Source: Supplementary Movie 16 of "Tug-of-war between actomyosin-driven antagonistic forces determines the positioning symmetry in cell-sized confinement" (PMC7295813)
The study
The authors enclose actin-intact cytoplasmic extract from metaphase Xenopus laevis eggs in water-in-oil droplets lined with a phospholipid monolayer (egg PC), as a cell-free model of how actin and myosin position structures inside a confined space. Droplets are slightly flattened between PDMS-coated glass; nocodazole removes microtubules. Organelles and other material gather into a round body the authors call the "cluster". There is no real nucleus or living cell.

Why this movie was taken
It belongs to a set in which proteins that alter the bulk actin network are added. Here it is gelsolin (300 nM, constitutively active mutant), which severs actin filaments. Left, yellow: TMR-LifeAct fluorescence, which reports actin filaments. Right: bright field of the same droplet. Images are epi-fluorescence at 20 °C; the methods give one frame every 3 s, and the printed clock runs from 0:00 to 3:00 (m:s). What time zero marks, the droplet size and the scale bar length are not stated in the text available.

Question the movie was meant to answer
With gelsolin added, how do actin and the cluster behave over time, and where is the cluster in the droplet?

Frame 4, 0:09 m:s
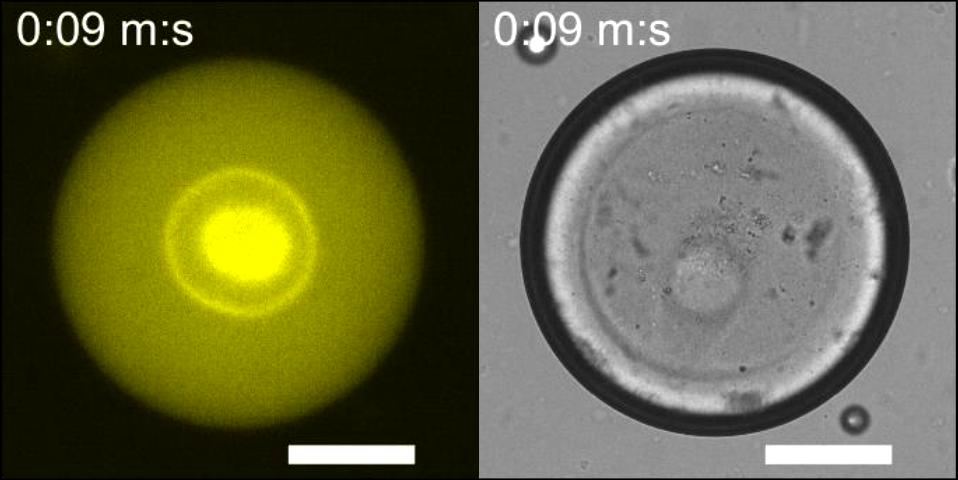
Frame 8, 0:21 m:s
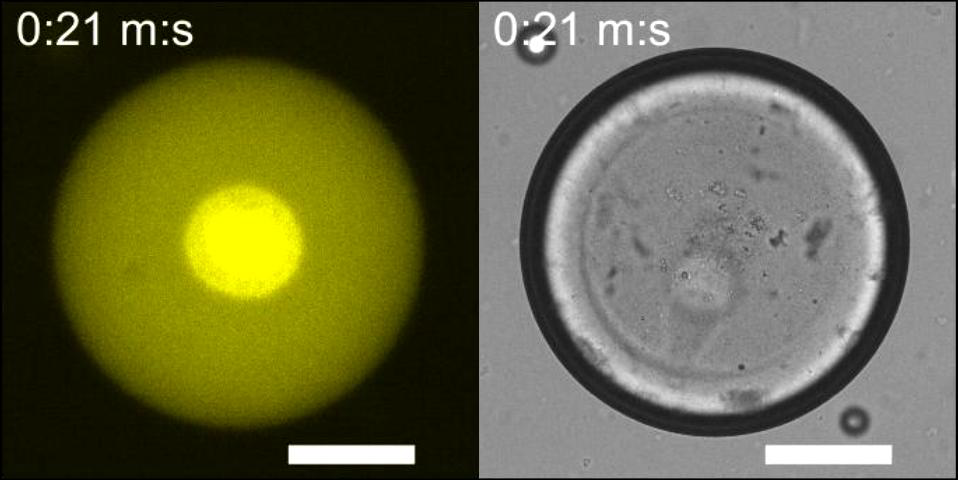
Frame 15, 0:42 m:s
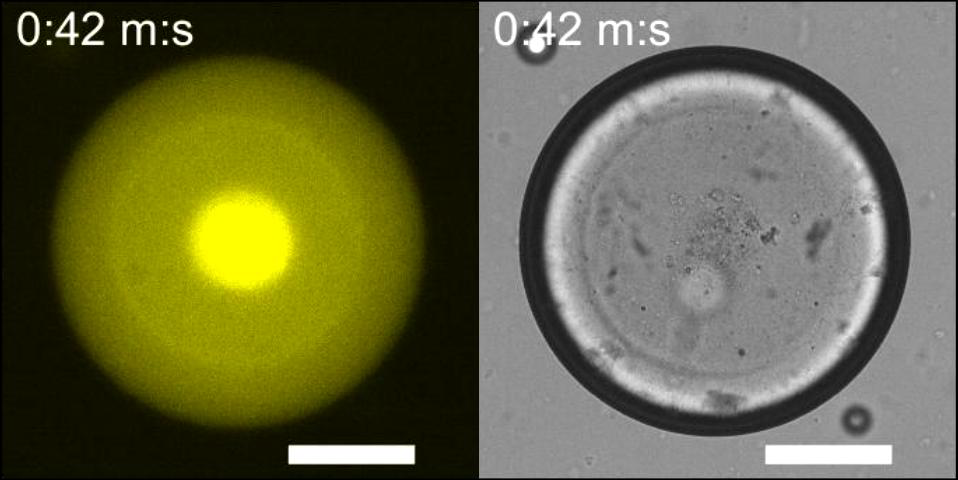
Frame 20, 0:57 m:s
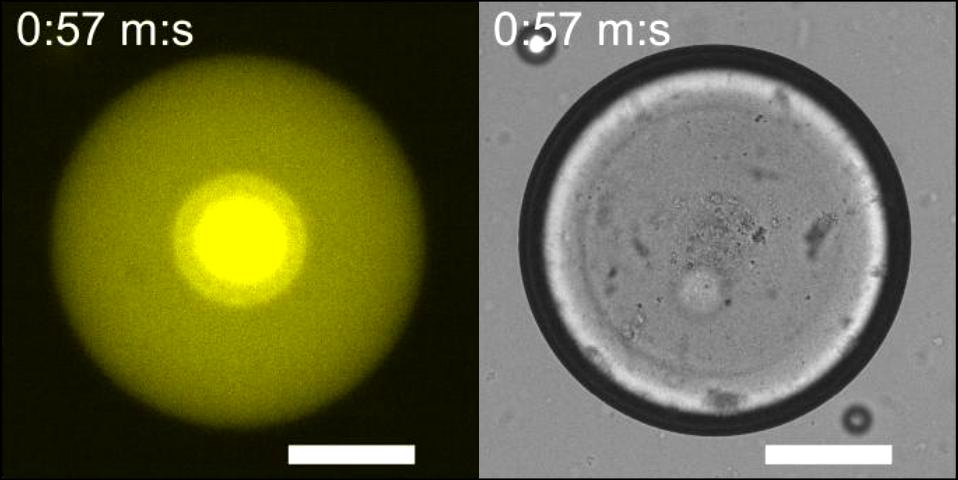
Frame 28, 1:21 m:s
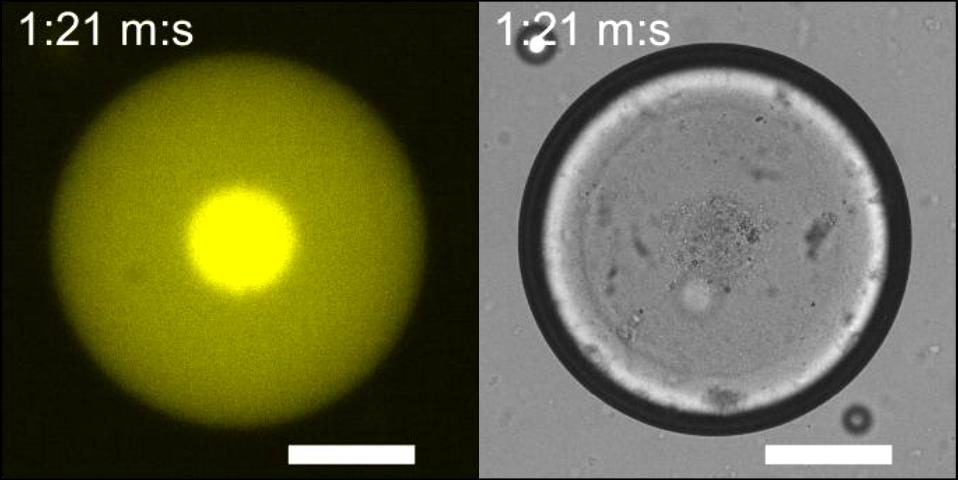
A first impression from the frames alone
Contractions change form, from a thin isolated ring to a broad filled shelf, as if pulsing is decaying toward smoother flow. Seen: at 0:09 the first ring is thin and sharp, with a clearly dimmer gap inside. The second ring at 0:51 is fainter with a partly filled gap. At 1:42 and 2:33-2:42 the third and fourth are broad shelves grading into the core, with no clean gap. The notes cover falling contrast and slower travel, but not this change of profile. Inference: the first contraction may detach a discrete sheet of network, whereas later ones pull a more continuous network, so the system may be relaxing toward steady inward flow. Repeated severing by gelsolin could favour this, but so could a start-up transient in any droplet. Core glare may exaggerate the filling.

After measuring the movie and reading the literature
Contracting actin rings lose their bright edge
In one droplet of frog-egg extract with gelsolin, four successive inward actin waves change from a thin bright ring to a dim filled band, mainly because the bright edge fades; the cause is untested and the pulsing does not stop.

What is missing comes first: nothing here tests cause. The core is saturated, so actin cannot be balanced between core and periphery; no side view was opened; there is one gelsolin droplet, filmed for three minutes.

The droplet holds frog-egg extract in which actin repeatedly assembles near the boundary and contracts onto a central mass. With gelsolin, four waves pass. The reader saw a thin ring with a dark gap become a broad shelf merging with the core. The pixels confirm it. At matched distance from the centre, the raw gap falls from 18.5 grey levels to 3.0, then zero. After subtracting the profile before each wave, brightness 12 um inside the front rises from 0.46 to 0.91 of the peak, and the intervals of the first and last waves do not overlap.

One correction: in this droplet the gap is not being filled. The rim excess drops from 34.6 to 12.7, while the excess 12 um further in drifts from 15.8 to 11.5. The wave loses its bright edge and keeps its inner foot.

Relaxation toward steady flow is not supported. All four waves stay separate, at intervals of 42, 48 and 54 s. The paper reports waves beyond 90 min, and in the long control movie a discrete ring is visible at 44 and 45 min, although that movie is confocal and lacks gelsolin.

Other droplets are mixed. Wave shape broadens from first to last in 3 of 6 droplets measured: gelsolin, mDia2 and calyculin A. It does not in the control or with CK666, and in alpha-actinin only over three waves. Pulse height falls in 6 of 8 droplets but in neither control. In mDia2 and calyculin A the inside does brighten, so the fading-edge account belongs to the gelsolin droplet alone. Intervals lengthen in 8 of 8, sometimes by one frame.

My preferred explanation, at about 40%, is early redistribution: these are the first waves after cluster assembly, the core grows, and less material may be left to build the rim. The flat pulse heights in both controls count against it. The main rival is optical: in widefield, a bowed or tilted wall projects as a sharp outer edge with a filled inside, and only the inner flank broadens. Side views of successive gelsolin waves would decide.

The paper ties ring-like and filled waves to droplet size and averages over three waves. The cycle-to-cycle change is a modest new case of that known distinction.

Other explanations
1. Projection of a tilted or bowed wall, about 30%. The wave is a hollow cylinder in a chamber 100 um high, seen by widefield at 0.40 NA. If different heights stop arriving together, the image shows a sharp outer edge and a filled inside. For: only the inner flank broadens; outer flanks overlay. Against: nothing measured. Untested.

2. Core glare, about 10%. For: the core is saturated and grows, and glare that changes within a wave is not removed. Against: the change survives pre-wave and equal-lag subtraction and appears in time traces at 0.55 and 0.65 R.

3. Decay toward steady inward flow (first reader), about 8%. For: each pulse is longer and weaker in this clip. Against: 4 of 4 waves stay separate, the paper reports waves beyond 90 min, and in control Movie 2 a discrete broken ring is visible at 44 and 45 min after shelf-like waves at 5 min (by eye). Movie 2 is confocal and without gelsolin, so this is indirect.

4. Gelsolin severing as the cause, about 7%. For: neither control broadens. Against: mDia2 and calyculin A also broaden, though with a rise inside that gelsolin lacks, so a gelsolin-specific part is not excluded with one droplet.

The remainder is unassigned, including variation between droplets.

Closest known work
PMC7295813 (source; opened) is the nearest. Same: ring-like and filled waves are distinguished in this system. Differs: by droplet size, not by successive cycles. Left as new: a ring-to-shelf series within one gelsolin droplet over four waves, without a tested cause.
PMC7173961 (opened, passages only). Same: contracting actin from frog-egg extract in droplets. Differs: continuous contraction, steady after 10-15 min; the passages read describe no ring-to-shelf series.
PMC13639344 (review; opened, passages only). Same system; waves for more than two hours; period not substantially altered by gelsolin or formin. No change of profile in the passages read.
PMC5783953 (not opened; abstract opening only). Theory of pulsing and flow with turnover.
From memory, not found by a check: a study of a size-dependent transition from steady contraction to waves in such droplets. A lead only.

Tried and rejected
First centring was pulled off by the scale bar; redone in a check. Post-wave subtraction gave negative gaps near the growing core, so pre-wave and equal-lag subtraction were used. Azimuthal tracking failed for wave 4 (44 um is the search edge), so its arrival time was dropped; sector tracking is reliable only from about frame 50. The alpha-actinin wave 4 shape (0.40; 16 of 24 sectors) runs against broadening and is not trusted, but its pulse duration at 0.55 R is longer (12.8 s). Calyculin A broadens in shape but its duration at 0.55 R does not (7.4, 4.5, 5.9, 6.9 s). Gap prominence is unreliable in the Movie 6 panels (2.4-2.6 um per px). The Movie 2 kymograph was uninformative: every fourth frame kept and a moving cluster. The idea that the edge fades over a constant inside was extended to other droplets and failed in mDia2 and calyculin A. Depth test with Movie 9: not possible within the movie limit.

